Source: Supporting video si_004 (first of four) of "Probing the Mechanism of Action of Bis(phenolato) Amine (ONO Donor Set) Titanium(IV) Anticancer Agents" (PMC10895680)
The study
The authors make a series of titanium(IV) complexes, add them to cultured human cancer cell lines, and use growth assays, flow cytometry, microscopy, proteomics and western blots to ask how they affect the cells.

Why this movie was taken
It is one of a set of four growth videos, of HCT-116 (human colorectal carcinoma) and MCF-7 (human breast carcinoma) cells, each with and without complex 3c (the allyl-substituted complex). This one is HCT-116 with 3c. The dose is not stated for the video; many other assays in the paper used 10 µM. It is a single greyscale field of transmitted-light images, apparently phase contrast, with no fluorescent marker mentioned. The field is 1.75 x 1.29 mm, with a 500 µm scale bar. The printed clock runs from 0 d to 5 d over 62 frames, so about 2 h per frame if evenly spaced.

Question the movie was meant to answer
How do the number, shape and behaviour of HCT-116 cells change, if at all, over five days with 3c?

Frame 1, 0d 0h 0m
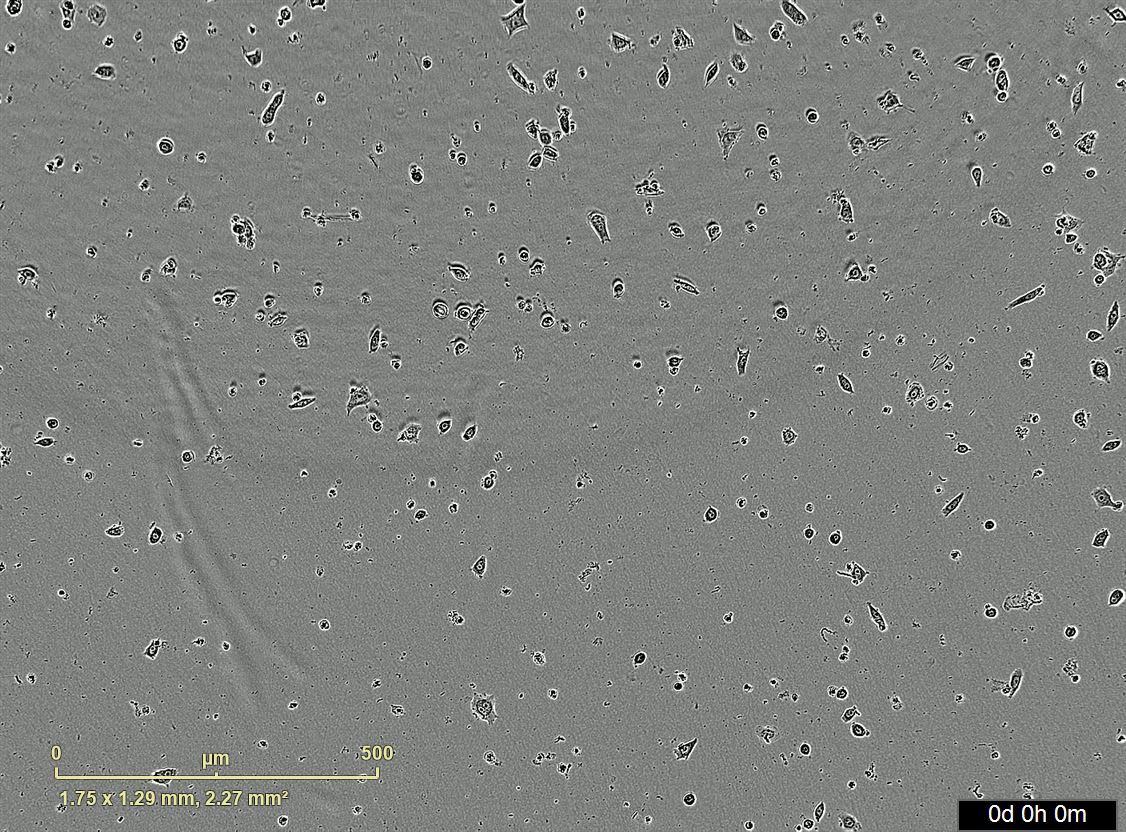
HCT-116 cells are epithelial carcinoma cells from the colon. In culture they normally settle, grip the dish through integrin adhesions, spread by actin-driven protrusion, and divide roughly once a day; daughters stay joined by cadherin junctions, so single cells become islands and then a sheet. A mutant KRAS keeps growth signalling on, while wild-type p53 leaves arrest and apoptosis available under stress. The experiment asks whether the titanium complex 3c slows division, kills cells or alters their adhesion and shape. Total area alone could not separate fewer divisions from more deaths, so the fate of individual cells matters.

At the start the population is sparse and mostly solitary, leaving ample room, so crowding should not limit early growth. Some cells have attached and spread into spindle or polygonal shapes with short protrusions; others are compact and round, and could be still settling, in mitosis, or dying. Many bodies are too small to be intact cells, and a few irregular, granular remnants look like broken cells, so some cells were probably damaged before or around clock zero. Handling at seeding could explain this as well as 3c, since the time of drug addition relative to the clock is not given, and some fine particles could be compound precipitate.

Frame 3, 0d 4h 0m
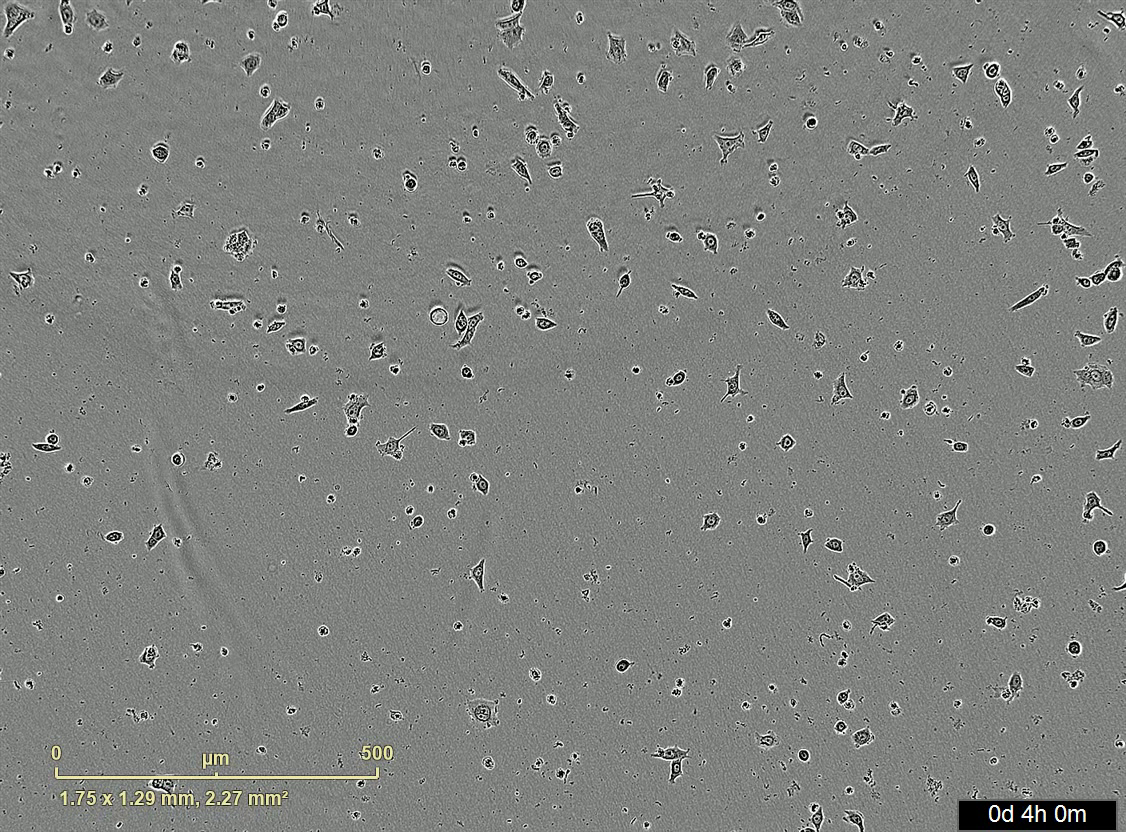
Many of the surviving HCT-116 cells are attaching and spreading, so the population is still settling and 3c has not broadly blocked adhesion or actin-driven shape change by 4 h. Several compact cells become angular or star-shaped as they put out short protrusions, probably by actin polymerisation against new integrin adhesions. This shows that some of the earlier round cells were only unspread. One polygonal cell draws out a long thin process as its body shifts away from the process's tip, which fits a trailing tail that is still stuck to the dish.

A minority behave differently. One body was already a smooth-edged disc at the start; its outline hardly changes while its interior becomes paler. A dead cell whose membrane has failed would look like this, but so would a droplet or gas bubble, since it neither spreads nor shows a nucleus. A clustered body flattens into a coarse granular mass, perhaps dying, though spreading of a clump is also possible. Most of the tiny round bodies stay unchanged, supporting their reading as fragments or dead cells. No division is clear yet, which is unsurprising over 4 h and says little about growth arrest.

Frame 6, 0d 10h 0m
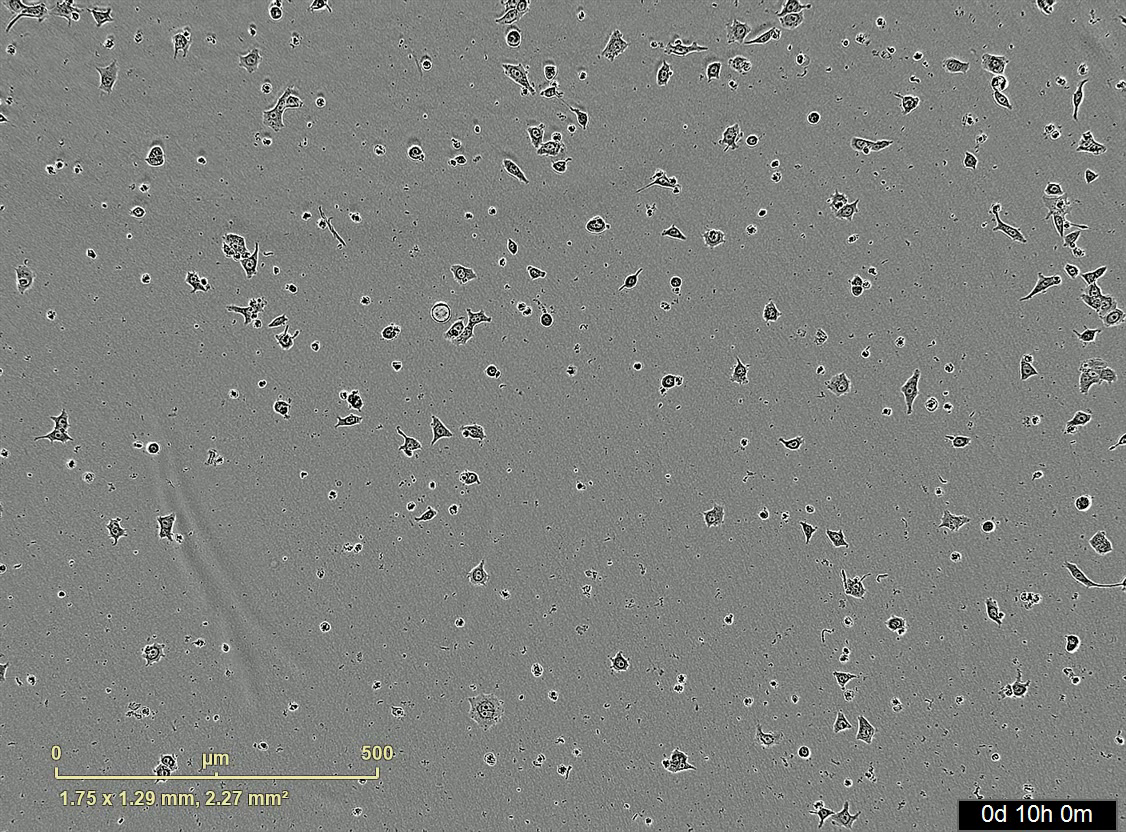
HCT-116 cells are now actively migrating and remodelling their shape, so 3c has not shut down their actomyosin and adhesion machinery by 10 h. Spindle cells shorten, compact cells put out new processes, and neighbours meet and part. One touching pair separates by 8 h and is back in contact by 10 h, so these early contacts are not yet stable cadherin-held islands.

The granular cluster releases a cell that spreads and extends a process, which corrects the earlier leaning toward death: it was a clump holding at least one viable cell, though the rest stays coarse.

Several spread cells round up again. One becomes a compact doublet by 10 h, a possible division; another turns lobed, which could be division, blebbing or an attached fragment. Neither outcome is settled until daughters flatten. The pale disc stays inert, as a dead, swollen cell would. The population has not clearly grown, which is still too early to call arrest.

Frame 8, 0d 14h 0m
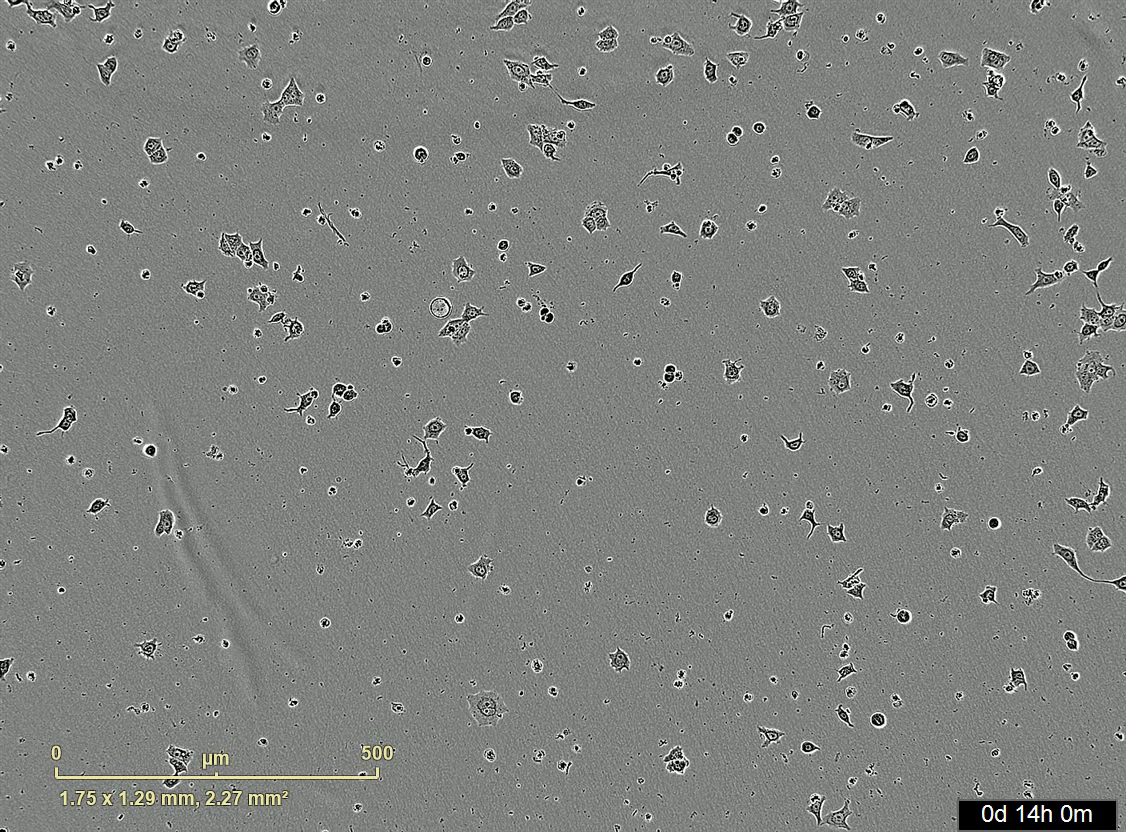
HCT-116 cells are completing division by 12–14 h, while contacts between them begin to last, so 3c has not imposed an immediate block on the whole population. Toward the right, the cell that had rounded and become a doublet by 10 h opens into two angular, touching cells by 12 h, so daughters there rebuilt their adhesions. One spread, star-shaped cell becomes a compact round doublet within 4 h, the sequence expected of mitotic rounding and cytokinesis, and several other compact cells also become paired. An oval body flattens into a small island of about three cells, by division or by a clump spreading.

Several groups stay together and flatten side by side, which fits strengthening cadherin junctions. The coarse cluster opens into polygonal cells, so more of it was alive than the last note implied.

A spread cell has newly rounded, probably for mitosis. A few others stay round through all three time points, longer than a normal mitosis of about an hour; they could be delayed in mitosis, poorly attached or dying. Other cells draw out long, branched processes, showing continued motility, perhaps with slow tail release.

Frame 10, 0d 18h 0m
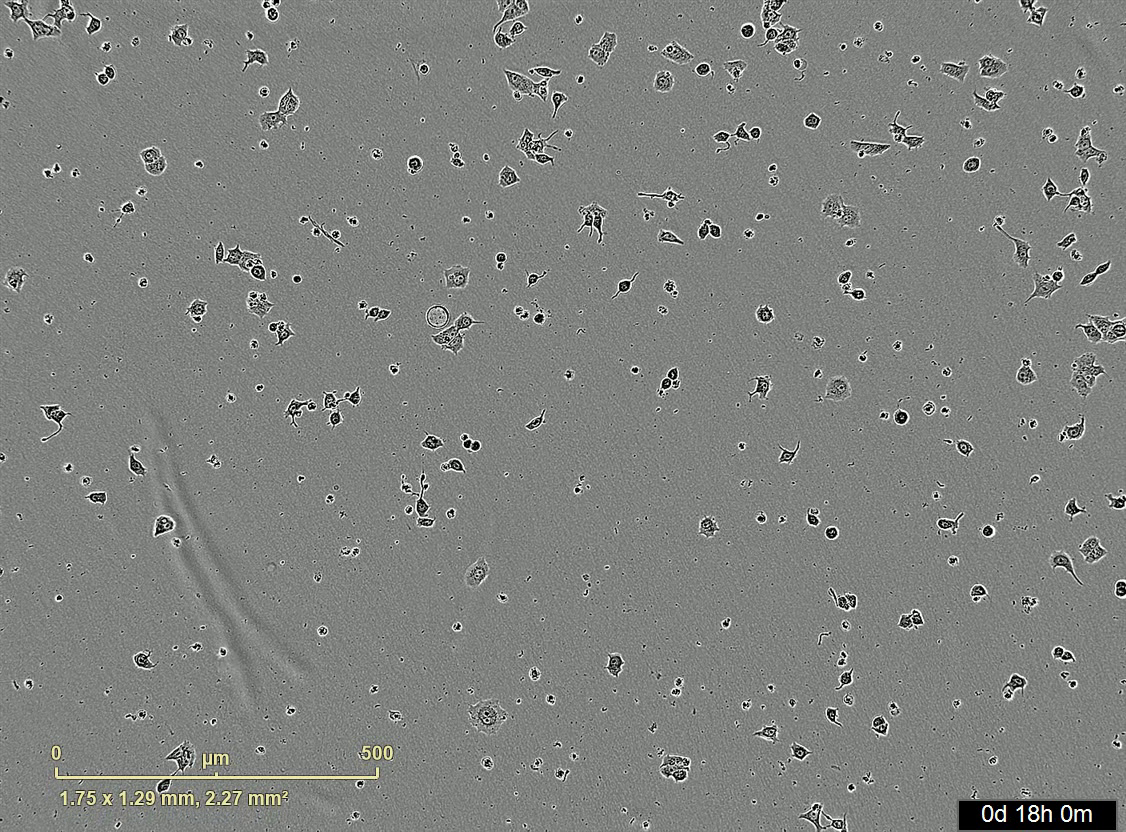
HCT-116 cells are now completing division, so at least part of the population passes mitosis and cytokinesis with 3c present. Below the pale disc, a spread cell rounds by 16 h and is a compact doublet by 18 h. Elsewhere a round cell becomes a doublet by 16 h and two angular, spreading bodies by 18 h, as expected when daughters rebuild integrin adhesions after the cleavage furrow closes. Other compact pairs also flatten, making division the likelier reading for several doublets noted earlier.

Some spread cells have newly rounded, probably entering mitosis. Not every round cell divides: one re-spreads as a single polygonal cell, which fits late attachment, though a failed division cannot be excluded. Another has stayed round for at least 4 h, so mitotic delay or dying remains possible.

Cell number has probably begun to rise, but only modestly. Without the untreated movie, these successes cannot rule out slowed cycling.

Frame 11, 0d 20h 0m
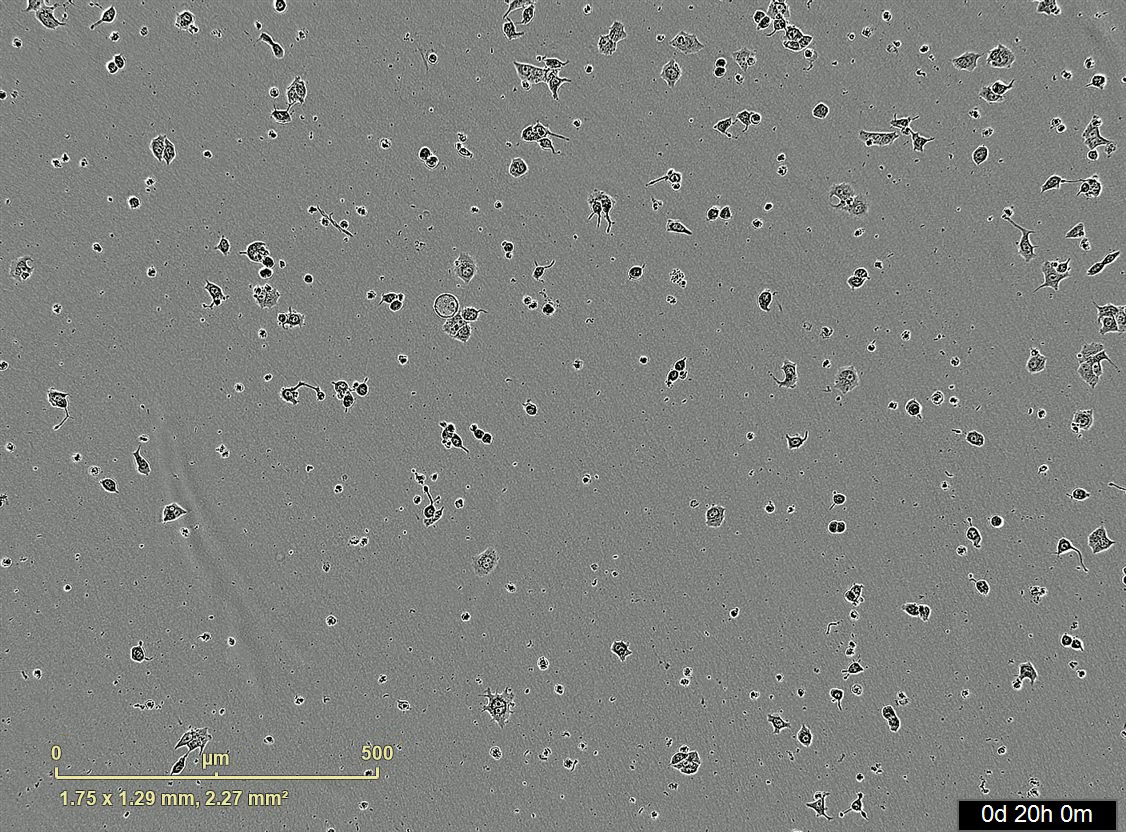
HCT-116 cells keep dividing at 20 h, so 3c has not closed off mitosis for this part of the population. At least two single round cells, one above the pale disc and a second right of centre, are tight doublets 2 h later, the timing expected of anaphase and cytokinesis. Their daughters have not yet flattened. The doublet below the pale disc also remains compact, so its daughters may be slow to rebuild adhesions.

Migration also continues. A star-shaped cell pulls in its short protrusions and moves about 25 µm away from a small round body, to which it stays joined by a long curved process. This is probably a stretched tail or a snagged fragment rather than a cytokinetic bridge. Its three neighbours draw into closer contact. One large flat cell shrinks its outline and leaves spikes, probably retraction fibres, as before mitosis or under stress.

Other round cells remain round and single, so delay or death is still possible there.

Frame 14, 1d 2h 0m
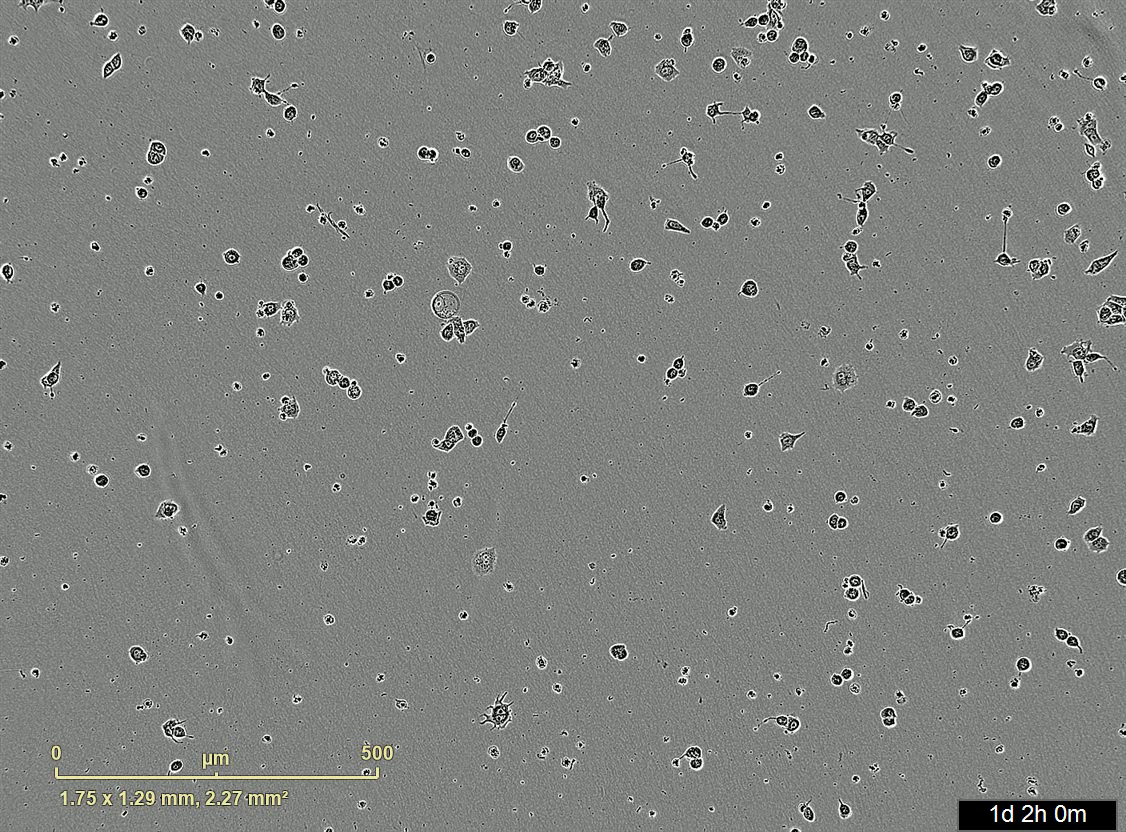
HCT-116 cells shift toward a more contracted, weakly spread state between 20 h and 26 h, although division and migration continue. The flat pair near the upper left draws into two rounded, touching bodies, and a broad pair right of centre narrows into compact cells. Increased actomyosin tension or weaker integrin adhesion would explain this; mitotic entry could account for some, but the rounding is not followed by an obvious rise in cell number.

Several doublets remain compact for the full 6 h, including the one below the pale disc, so these daughters are slow to respread. Near the top, right of the midline, a doublet becomes one round body by 24 h and stays so, which could mean that its cleavage furrow reopened; fusion or overlap is also possible. Another doublet, near the upper left edge, does lengthen into two joined spindles, and one round cell on the right becomes a probable dividing pair, so the response is mixed. A round cell below and right of the disc spreads and polarises without dividing, then migrates with a long tail. The star-shaped cell's curved process disappears as cell and fragment come together, supporting a tether. The pale disc widens slightly while staying featureless, more like a bubble or an empty, swelling cell ghost than a living cell.

Stress from 3c is possible, but needs the untreated comparison.

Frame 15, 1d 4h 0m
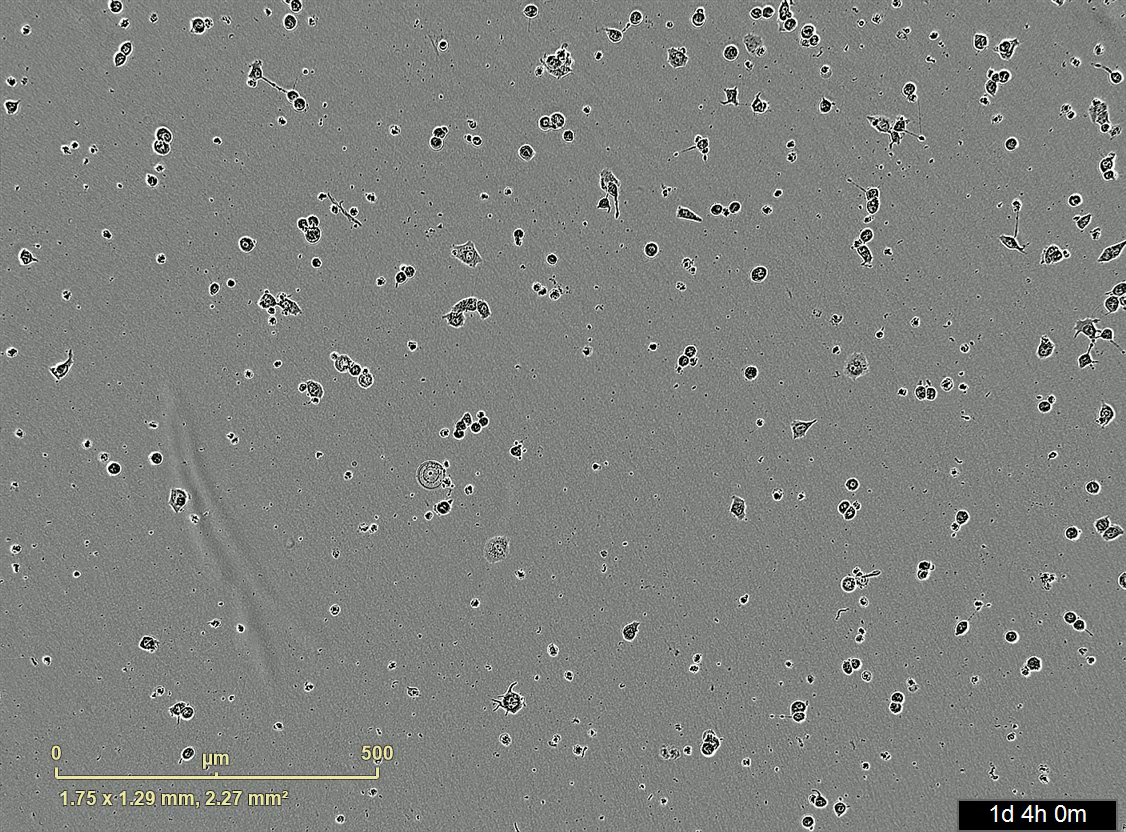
The shift toward contracted, poorly spread HCT-116 cells continues at 28 h, without a clear rise in number. The long-tailed cell below and right of the disc's former place appears to have pulled in its process and become compact; another tailed cell right of centre rounds completely. The doublet of spindles near the upper left shortens again, so its earlier respreading was not sustained, and a flat group below centre condenses into small rounded bodies. Stronger actomyosin tension or adhesion loss could explain this; some cells may instead be entering mitosis. One round cell toward the right becomes a possible dividing pair.

The response remains uneven: the cell formerly above the disc stays spread as a broad polygon, and the trio below stays joined in an arc, so adhesion and contacts still work there.

The pale disc seems to move about 290 µm and settle near another cell. It was therefore only loosely attached, probably carried by fluid; a dead swollen cell is possible, but a droplet or bubble is at least as likely.

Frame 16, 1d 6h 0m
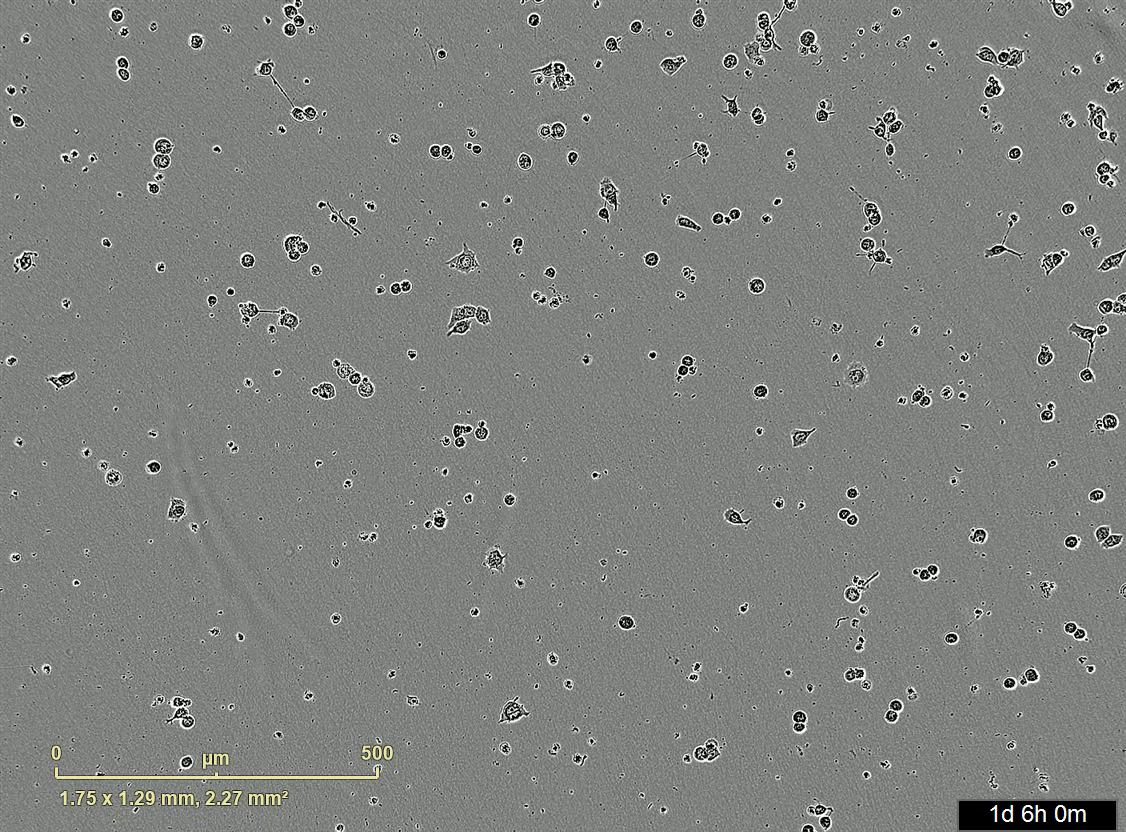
HCT-116 cells remain mostly contracted at 30 h, with no clear rise in number, though a minority still spread and pull on one another. A tailed cell toward the lower right and a spindle-shaped cell below centre both become round, and the branched group at upper right draws into a compact cluster. High actomyosin tension, adhesion loss or mitotic entry could each explain this; no new division is unambiguous.

The arc-shaped trio instead flattens into joined polygons, and the cell above it extends sharper points, so adhesion and contacts persist there. A touching pair to their left separates but stays joined by a straight, taut process, probably a stretched adhesion or membrane tether; a late cytokinetic bridge is less likely.

At far left, a compact round cell becomes larger, paler and granular, which suggests swelling or early membrane damage. The pale disc has vanished from its last position, consistent with loose debris or a bubble, so it is weak evidence for cell death.

